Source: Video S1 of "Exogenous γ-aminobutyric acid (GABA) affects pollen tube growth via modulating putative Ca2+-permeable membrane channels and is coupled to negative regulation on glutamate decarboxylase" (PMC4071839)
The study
The authors grow tobacco (Nicotiana tabacum SR1) pollen tubes in culture and test how the signalling molecule GABA, and glutamate decarboxylase (GAD), the enzyme that makes it, bear on tube growth. They use added GABA and 3-MPA, an inhibitor of GAD.

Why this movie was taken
It is the untreated control for a comparison with tubes given 1.0 mM 3-MPA, which are filmed in a separate movie. The tube is stained with FM4-64 (red), which the authors use as a vesicle dye and which was internalized within 20 min. There is a single panel showing one tube, with its rounded end, presumably the growing tip, at the top. The movie has 30 frames. The frame interval and scale are not stated for the movie and no clock or scale bar is visible; a related still figure covers 6 s.

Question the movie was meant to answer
Where is the vesicle dye in a normal pollen tube, and does the labelled material move in any consistent direction?

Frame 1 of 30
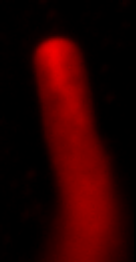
A tobacco pollen tube is a single cell that grows only at its tip, where secretory vesicles fuse with the plasma membrane and deliver membrane and pectin-rich wall material. In other work on flowering-plant tubes, myosin carries vesicles forward along actin cables near the cell's flanks. Excess membrane is retrieved by endocytosis, and vesicles flow back through the core, a "reverse fountain" that packs them into an inverted cone at the apex. FM4-64 inserts into the plasma membrane and enters with endocytic membrane, so after uptake it marks endosomes and vesicles recycling through this pool. This untreated tube sets the baseline for asking whether blocking GAD, and so GABA synthesis, disturbs that traffic.

Here the tube looks polarised and healthy: the dome is smooth and the flanks run evenly, without swelling. FM4-64 is most concentrated just beneath the apex and narrows into a central tail reaching back into the shank, with dimmer cytoplasm on either side, as expected of a vesicle cone feeding a rearward stream. The cone is stronger on one side of the dome, perhaps from uneven delivery or a tilted focal plane. The shank carries weaker, diffuse label, probably endomembranes too small or blurred to resolve. A single frame cannot show direction of movement or growth.

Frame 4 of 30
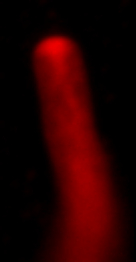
The tube is sending labelled membrane backward from its apical pool in a discrete pulse, the first evidence here of direction. The FM4-64 tail, at first continuous with the apical cone, thins just behind the tip while its brighter part shifts down the core. By the end of the interval the subapex has dimmed and the shank near the bend is somewhat brighter, which fits rearward transport better than bleaching alone, although blurred signal and focus shifts limit how well one packet can be followed. The stream is probably vesicles and endosomes carried on central actin bundles, as known from other pollen tubes.

The remaining label forms a shorter, broader cap against the apical membrane, so the tip keeps or refills its vesicle pool as the tail drains. The long tail of the first frame was therefore a passing state. The dome also edges forward very slightly while staying smooth, consistent with slow growth, but too little to be sure.

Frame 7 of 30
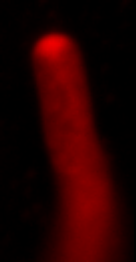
The tube is now clearly growing: its dome has moved forward by a few percent of the tube's width while the flanks behind and the specks in the medium have kept their places, so stage drift is unlikely. This strengthens the tentative earlier reading and fits new membrane and wall being added at the apex.

As it advances, the tip holds its vesicle pool while the rearward stream empties. The FM4-64 tail leans toward one flank, fades and breaks away from the cap, leaving only a faint patch behind it, and the brighter region near the bend shifts farther back and dims. Bleaching may add to the dimming, but alone it would not shift the label rearward or spare the cap. The stream is therefore less strictly central than I described, perhaps because its actin track or the focal plane is off-axis.

The cap becomes compact and stays stronger on the opposite side of the dome, so retention or resupply there probably balances export.

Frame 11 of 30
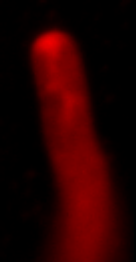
The tube releases a second rearward pulse from its apical vesicle pool, so the export seen earlier repeats. The FM4-64 cap first deepens into a broad plug, then stretches down the core as a tail whose leading end travels more than one tube width back. The tail thins, leans toward the flank opposite the brighter side of the dome, and breaks into two patches that lie behind a smaller cap. Label appears successively farther back in cytoplasm that had been dim, which bleaching cannot produce and a focus shift would hardly mimic. The packet covers roughly a third of a tube width per frame, about twenty times the dome's pace, so it is transported backward and not simply left behind by the growing tip.

This refines my earlier idea of balanced retention and export: any balance probably holds only over a whole cycle, with the pool filling and then spilling into the reverse-fountain stream. The split tail may reflect vesicles and endosomes entering separate actin tracks, though actin is not labelled here. The dome keeps advancing smoothly, so this release accompanies growth; whether the two are coupled in rhythm remains untested.

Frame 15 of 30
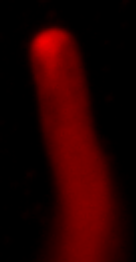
The tube refills its apical vesicle pool and begins a third release, so export now looks like a repeating cycle. Of the two patches from the last pulse, the larger one in the core drifts farther back, slowing as it goes, while the smaller one stays almost in place. Both fade into the shank's diffuse label, as expected if their vesicles and endosomes disperse or merge with other endomembranes, though some may leave focus. As they fade, the FM4-64 cap swells into a deep, blunt plug on the brighter side of the dome. The plug then lengthens rearward and narrows into a tail slanting toward the core. Since the pool deepens before it spills, this supports the fill-then-spill idea and argues against steady leakage.

What refills the pool is less clear: no labelled stream is seen running forward along the flanks, so arriving vesicles may be too sparse or blurred to detect, or local endocytosis may contribute. A thin zone of label spreads under the apical membrane toward the dimmer shoulder, but the bulk of the pool shifts farther toward the brighter one, so the cap becomes more lopsided. The dome creeps forward slowly and smoothly, with no visible growth burst tied to release.

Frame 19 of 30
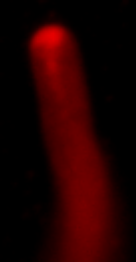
The tube completes the weak third release, then refills and spills a fourth, stronger packet, so the cycle continues but with uneven size and timing. The slanting FM4-64 tail first fades into the shank while the cap persists. The pool then deepens into a large, blunt plug and tapers to a cone with a knob at its rear end. The knob separates and moves down the core, dimming and leaving a shallow cap with an abrupt rear edge. This sequence again favours filling before spilling, and detachment suggests that a cluster of vesicles or endosomes leaves together. In other work, long actin cables stop short of the apical clear zone and vesicle motion there is attributed to diffusion and advection [PMC4844360], so the knob may leave by bulk flow before it reaches any central cable.

The retained pool also shifts from one shoulder toward the midline of the dome. A fixed focal tilt therefore cannot explain the earlier lopsidedness; changing vesicle delivery or retrieval is more likely. The dome stays smooth and advances faster, by about 7-8% of a tube width against about 5% over the previous four frames. Growth therefore quickens through both refilling and release instead of marking either step.

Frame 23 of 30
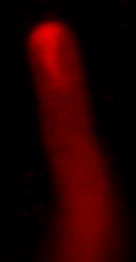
The tube refills its apical pool and spills it a fifth time, again filling before export. The detached knob from the last packet fades into the core while the shallow FM4-64 cap deepens into a plug, heaviest toward its usual shoulder. The plug then pushes out a broad tongue, which narrows into a tail still joined to the cap. Its rear end curves across the core toward the opposite flank. The plug's near-flank part clears as the tail extends, so vesicles and endosomes are probably drawn into one lane, perhaps set by actin bundles, rather than diffusing evenly backward.

This packet leaves as a continuous stream, so detachment of a knob is not a fixed feature of release. The opposite shoulder stays dim beside a sharp boundary, suggesting that organised flow or cytoskeleton confines the pool. The pool's return off-centre supports shifting delivery or retrieval. The smooth dome gains about 7% of a tube width. It moves quickly while the pool refills and slows by about half as the tail extends, so growth is not steady, but one such pairing cannot show that export slows it.

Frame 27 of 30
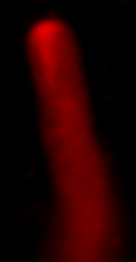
The tube carries its fifth packet well down the shank, and the previously dim subapical cytoplasm gains label as it passes. The FM4-64 tail breaks into uneven clumps, then lengthens to about one tube width. Its rear end slants into the core and separates as a broad, faint patch farther back, leaving a thinner tail under a shallower cap. I earlier took this release as a continuous stream without detachment; it now looks as though a stream can shed a packet later.

The patch widens and dims as it travels, so its vesicles and endosomes probably spread apart or merge with other endomembranes. The tail has also moved closer to the flank below the brighter shoulder, so the export lane is not fixed; the actin bundles that probably guide it may be rearranging. The sharp edge beside the dim shoulder softens as label rises there, which suggests leakier confinement, though focus could contribute. The dome edges forward, still smooth.

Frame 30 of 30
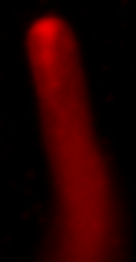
The tube clears its fifth packet and sheds smaller clumps from a pool that has only partly refilled, so filling and export can overlap; my strict fill-before-spill sequence was too simple. The old FM4-64 tail breaks, leaving one patch near the flank and another in the core, and both fade into the shank. Meanwhile the apical pool thickens into a short wedge, whose rear end then becomes a clump joined to the cap by a weaker neck, with a fainter clump behind it. These are probably vesicles and endosomes entering the rearward stream.

The sharp edge beside the dim shoulder returns, so the leakier confinement I suggested was temporary at most. The dome advances another few percent of a tube width, still smooth.

Across the movie, labelled membrane concentrates at the growing apex and its resolvable packets move rearward, in irregular pulses. Forward delivery must be inferred, since no anterograde stream was seen, and this single control cannot show whether GABA affects the traffic.

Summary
A pollen tube grows only at its tip, where vesicles add membrane and wall material. In other flowering-plant tubes, vesicles travel forward near the flanks, and excess and recycled membrane returns through the core. Here FM4-64, marking internalized membrane, stays concentrated beneath the apex while the tube grows smoothly by roughly 40–45% of its width, at a pace that varies about twofold. No time scale is given, so frame numbers serve as times.

The tube empties a long subapical tail by frame 7 and keeps a compact cap. It sends a second packet rearward by frame 11, then a weak third around frame 15. The pool refills and spills a fourth, knob-like packet by frame 19, and a fifth leaves as a curving tail by frame 23. That tail lengthens and breaks up by frame 27, and smaller clumps follow by frame 30. Packets fade into the shank, probably by dispersing or merging with endomembranes. The pool usually deepens before spilling, though the two overlap at the end.

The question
The movie answers this partly. Location is clear: the vesicle dye is most concentrated in a cap or cone beneath the apical membrane, usually toward one shoulder, with a variable tail into the subapex and weaker diffuse label in the shank (frames 1, 7, 15, 23 and 30). Direction is consistent for the core packets that can be followed: they move from the apex backward (frames 1–7, 7–11, 15–19 and 23–27), along lanes that shift sideways. The clearest, in frames 8–12, covers about a third of a tube width per frame, some twenty times the dome's pace, so growth does not simply leave it behind. Forward delivery is not resolved, so the full circulation pattern is inferred. Absolute speed cannot be measured without the interval and scale. In the companion 3-MPA movie the tip hardly advances and label fills much of a swollen apex, but one tube per condition cannot show whether GAD or GABA matters.

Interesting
Export and growth seem to keep different rhythms. The dome is slow in frames 1–4, 11–15 and 22–27 and faster in frames 5–7, 15–21 and 27–30, while the pool spills about every four frames, in slow spells (frame 14) and fast ones (frame 18). Release into the core may therefore be buffered from exocytosis at the tip. I am fairly confident of the pulses and of the changing pace, less so of the uncoupling, since fewer than three growth cycles are seen. Timed kymographs of pool intensity and tip position in many tubes, with a calcium reporter, would test it.

Core packets run backward, but flank label shows no consistent direction, and smaller clumps left beside the main packet nearly stall and fade in place (frames 11–14 and 27–29). They may sit where a rearward core stream meets a forward flank stream. Confidence is low, because the clumps are faint. Photoactivating a vesicle marker in core and flank separately would show the flow in each lane. The tip's slight sideways drift is not evidence of turning: it fits the tube's existing tilt plus a small sway of the whole tube.

The pool often ends sharply beside the dim shoulder (frames 23 and 30), and export lanes shift. Other work places the long actin cables behind the apical clear zone, with vesicles inside it moving by diffusion and advection and finer apical actin shaping their paths [PMC4844360]. A changing actin fringe could thus set the boundary and redirect the outflow. I am moderately sure of the boundary, but its cause is a guess. Imaging FM4-64 with an actin marker, before and after low-dose latrunculin B, would test this.

